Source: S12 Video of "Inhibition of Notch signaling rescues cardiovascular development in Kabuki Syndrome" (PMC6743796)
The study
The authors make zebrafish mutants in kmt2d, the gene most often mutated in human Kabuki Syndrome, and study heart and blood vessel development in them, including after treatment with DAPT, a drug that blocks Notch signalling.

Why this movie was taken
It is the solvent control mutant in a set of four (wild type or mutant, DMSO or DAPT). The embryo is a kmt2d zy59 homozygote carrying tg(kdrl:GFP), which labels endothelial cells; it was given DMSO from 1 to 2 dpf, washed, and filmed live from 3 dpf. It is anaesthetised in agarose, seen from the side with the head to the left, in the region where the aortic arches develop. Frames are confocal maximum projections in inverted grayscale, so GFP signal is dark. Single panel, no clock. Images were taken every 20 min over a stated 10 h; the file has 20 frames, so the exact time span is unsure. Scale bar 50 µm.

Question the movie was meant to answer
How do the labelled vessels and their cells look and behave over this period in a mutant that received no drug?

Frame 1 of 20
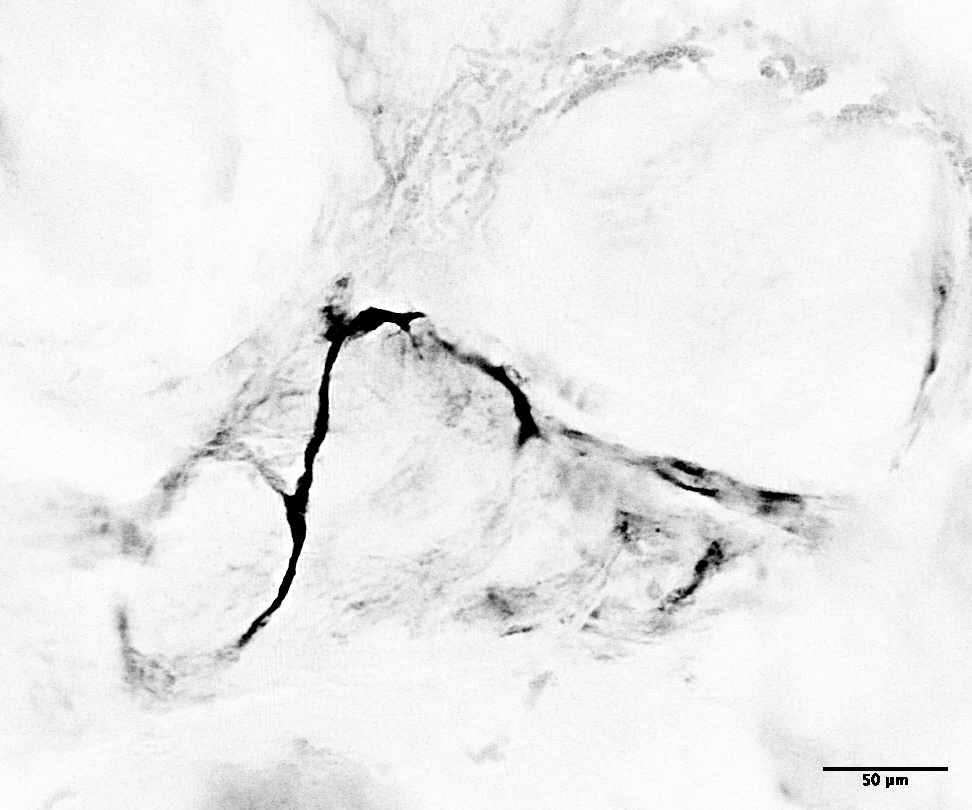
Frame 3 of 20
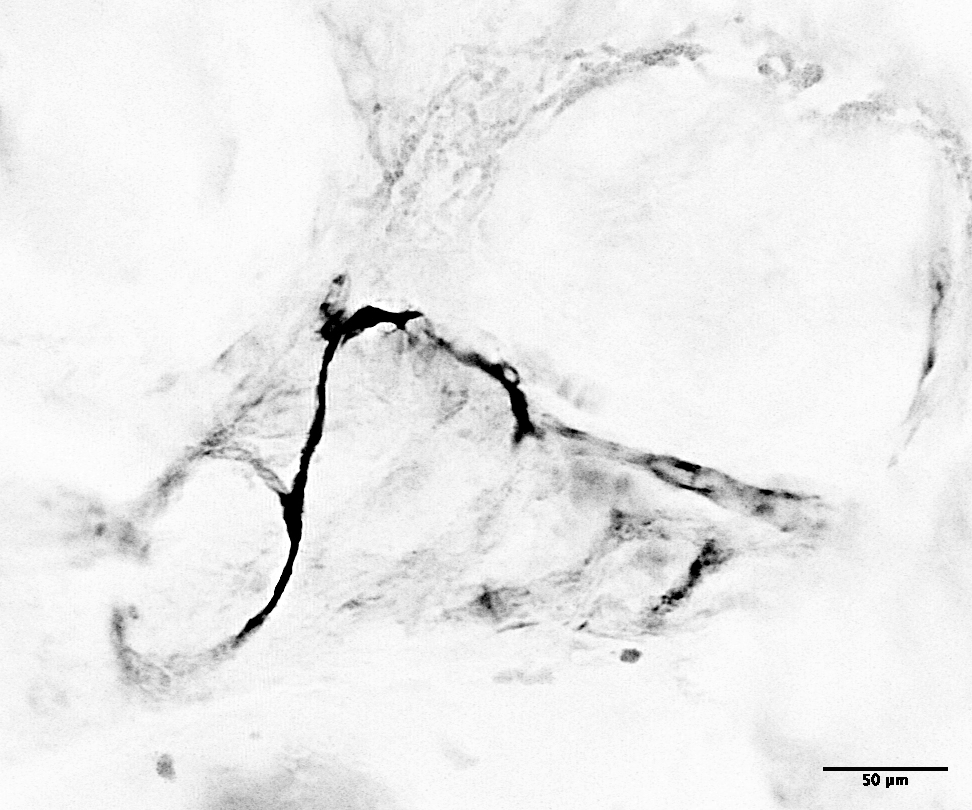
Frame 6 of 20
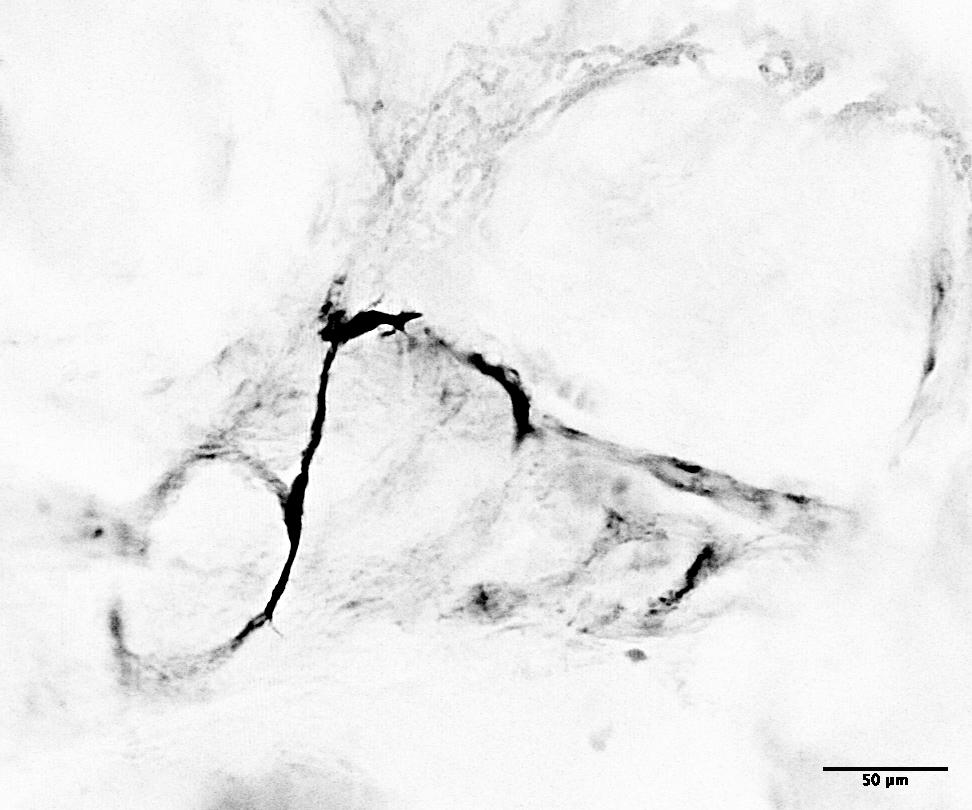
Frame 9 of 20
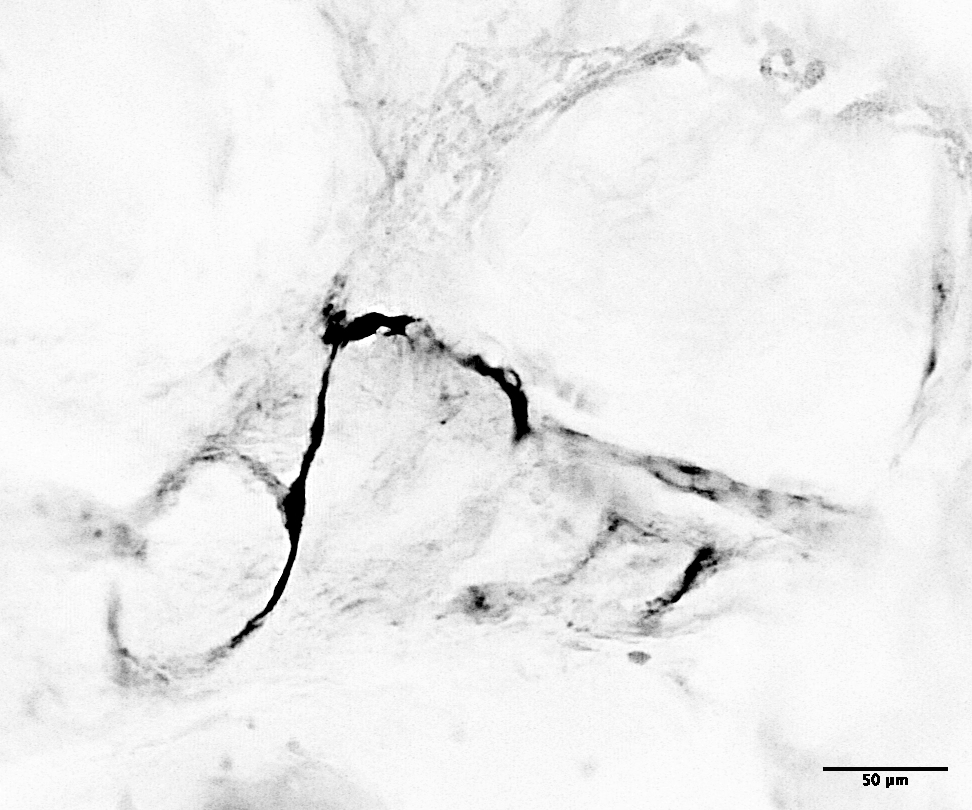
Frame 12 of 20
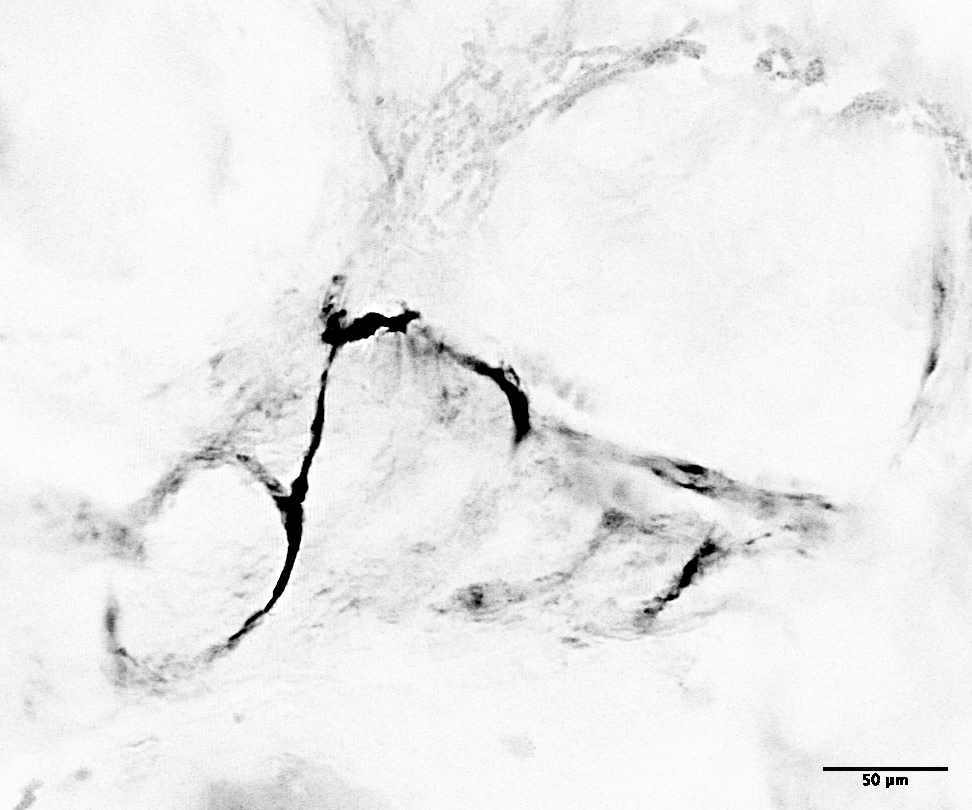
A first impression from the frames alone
A faint ventral cell or sprout tip shifts toward the head while a continuous tract emerges behind it. The notes do not follow this structure. Frames show a diffuse spot in the early frames that becomes more compact. It shifts toward the head by roughly 10 µm (estimated from the close-ups) while the strand junction and the end of the caudal segment stay almost fixed. The caudal node seems to shift the same way by a smaller amount. Between spot and node, scattered faint signal in frames 1-4 becomes a recognisable tract from about frame 6 and a smoother line by frames 14-20. Inference: a deep or weakly kdrl-expressing sprout, perhaps a ventral pharyngeal vessel or lymphatic-related cell, is advancing or consolidating slowly. If so, this is the only sustained directional change in the movie and it qualifies the conclusion that no vessel extends.

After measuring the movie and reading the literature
Moving tissue carries a probable stunted arch vessel
In one untreated zebrafish mutant, a faint spot in the throat region slides about 10 micrometres toward the head, but faint tissue just ahead of it slides equally far, so crawling is not shown, while the blurred strip behind it sharpens early in the movie, for an untested reason, into a line that is probably the remnant of a stunted gill-arch artery.

Depth, lumen and cell type cannot be tested in these projections, and this is 1 spot and 1 tract in 1 embryo. Within those limits the first reader's shift and line are real, but an advancing sprout is not supported.

The spot moves 22-26 px, about 10 µm, headward. About a third comes by frame 3, when the caudal vessels also shift, which suggests settling. Dorsal vessels hardly move, so against them it looks like migration. Faint tissue just ahead of the spot, tracked in windows that exclude it, moves -25.1 px against -24.9 px; from frame 5, -13.7 against -13.9. A fit through 33 overlapping windows leaves the spot 3 px or less of its own motion. Some measurements go the other way: tissue directly dorsal moves only 9-15 px and tissue behind about 15. The spot therefore rides in a fast-moving band, not a uniformly moving field, and a small contribution of its own is not excluded. A similar gradient appears in the DAPT-treated mutant S14, where arch roots move 6-10 px and ventral tips 17 px. It is seen only at the front in S13, and S11 is dominated by rotation. So the gradient is clear in 1 of 3 movies, and spot plus tract recur in 0 of 4 examined.

The tract does sharpen. In frame 1 it stands out no more than random paths through weak tissue; in 15 of 15 frames from 6 to 20 it exceeds the best random path. The cause is untested. Stretching was my first idea, but when the line formed the spot had gained only about 1-4 px on the node, and path length did not rise. The rise coincides with settling, with brightening of the spot and with clearing of pale stripes across the strip, so a change of depth or overlying tissue is a leading candidate. Signal on the path rises about 35% before falling, so true consolidation of a vessel cord remains possible.

The likely identity, inferred by eye, is a rudimentary aortic arch: it slopes forward and down from near the dorsal aorta like its neighbour and the rescued arches in S14. Fig 9G, the last time point of this movie, shows spot and tract beside the label AA*, abnormal or missing arch sprouts. The text says thin atretic arches form around 3 dpf and become vestigial, and stat4 mutants have similar narrow, short arch arteries.

The structure is thus already in the source figure. What is left as new is the time course of one sharpening tract in one embryo, which may be optical.

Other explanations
1) Active migration or sprout-tip advance: about 12%. For: spot outruns node, strand, and tissue dorsal to and behind it. Against: tissue ahead keeps pace, small residual, no filopodia seen ahead of it (by eye).
Causes of the line (separate question): 2) Settling, refocusing or unmasking: about 50%. For: main rise falls in frames 1-8, with early settling; spot peak rises 128 to 182 by frame 4; pale diagonal stripes across the strip clear by about frame 5. Against: line persists to frame 20; strand and caudal vessel means are nearly flat (63 to 66, 45 to 46).
3) Real late consolidation of an atretic arch: about 35%. For: path signal +35% by frame 8-10; paper describes atretic arches around 3 dpf. Against: signal falls again; no wall or lumen resolved.
4) Tissue stretch aligning the strip: about 15%; the timing and path length are against it.
5) Lymphatic, macrophage or thyroid-associated tissue instead of an arch: about 15%; no marker, untested.
6) Repeated frames or a display change: not supported; background median constant and frame differences even.

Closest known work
Nearest: PMC6743796 (source; opened): same embryo in Fig 9G, and atretic arches forming late at 3 dpf. Left as new: only the time course of one sharpening tract. PMC5338034 (opened passages): stat4 mutants have stenosed, narrow, short arch arteries 3-6; different gene. PMC10114070 (opened passages): cxcr4a mutants, arch stenosis, time-lapse of progenitors condensing at 36 hpf and sprouting dorsally at 48 hpf; different gene and earlier stage. PMC8091578 (opened passages): thyroid moves headward along hypobranchial arteries and ventral aorta; another tissue. PMC7847271 (abstract only): arch artery progenitors.

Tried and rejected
Stretch as the main cause of the line: rejected on timing and path length. Regional phase correlation: the spot window gave -33 px, larger than the centroid track, not used. First minimal-path controls fell on bright vessels; replaced by random paths in weak tissue. Coarse grid left most weak tissue untracked; replaced by a denser clipped grid with forward-backward check. The small-template spot track had 4 px forward-backward error and was not relied on. Bleaching, saturation and repeated frames checked; saturation in the bright caudal vessel rises slightly (0.014 to 0.032). S6 judged by eye only.

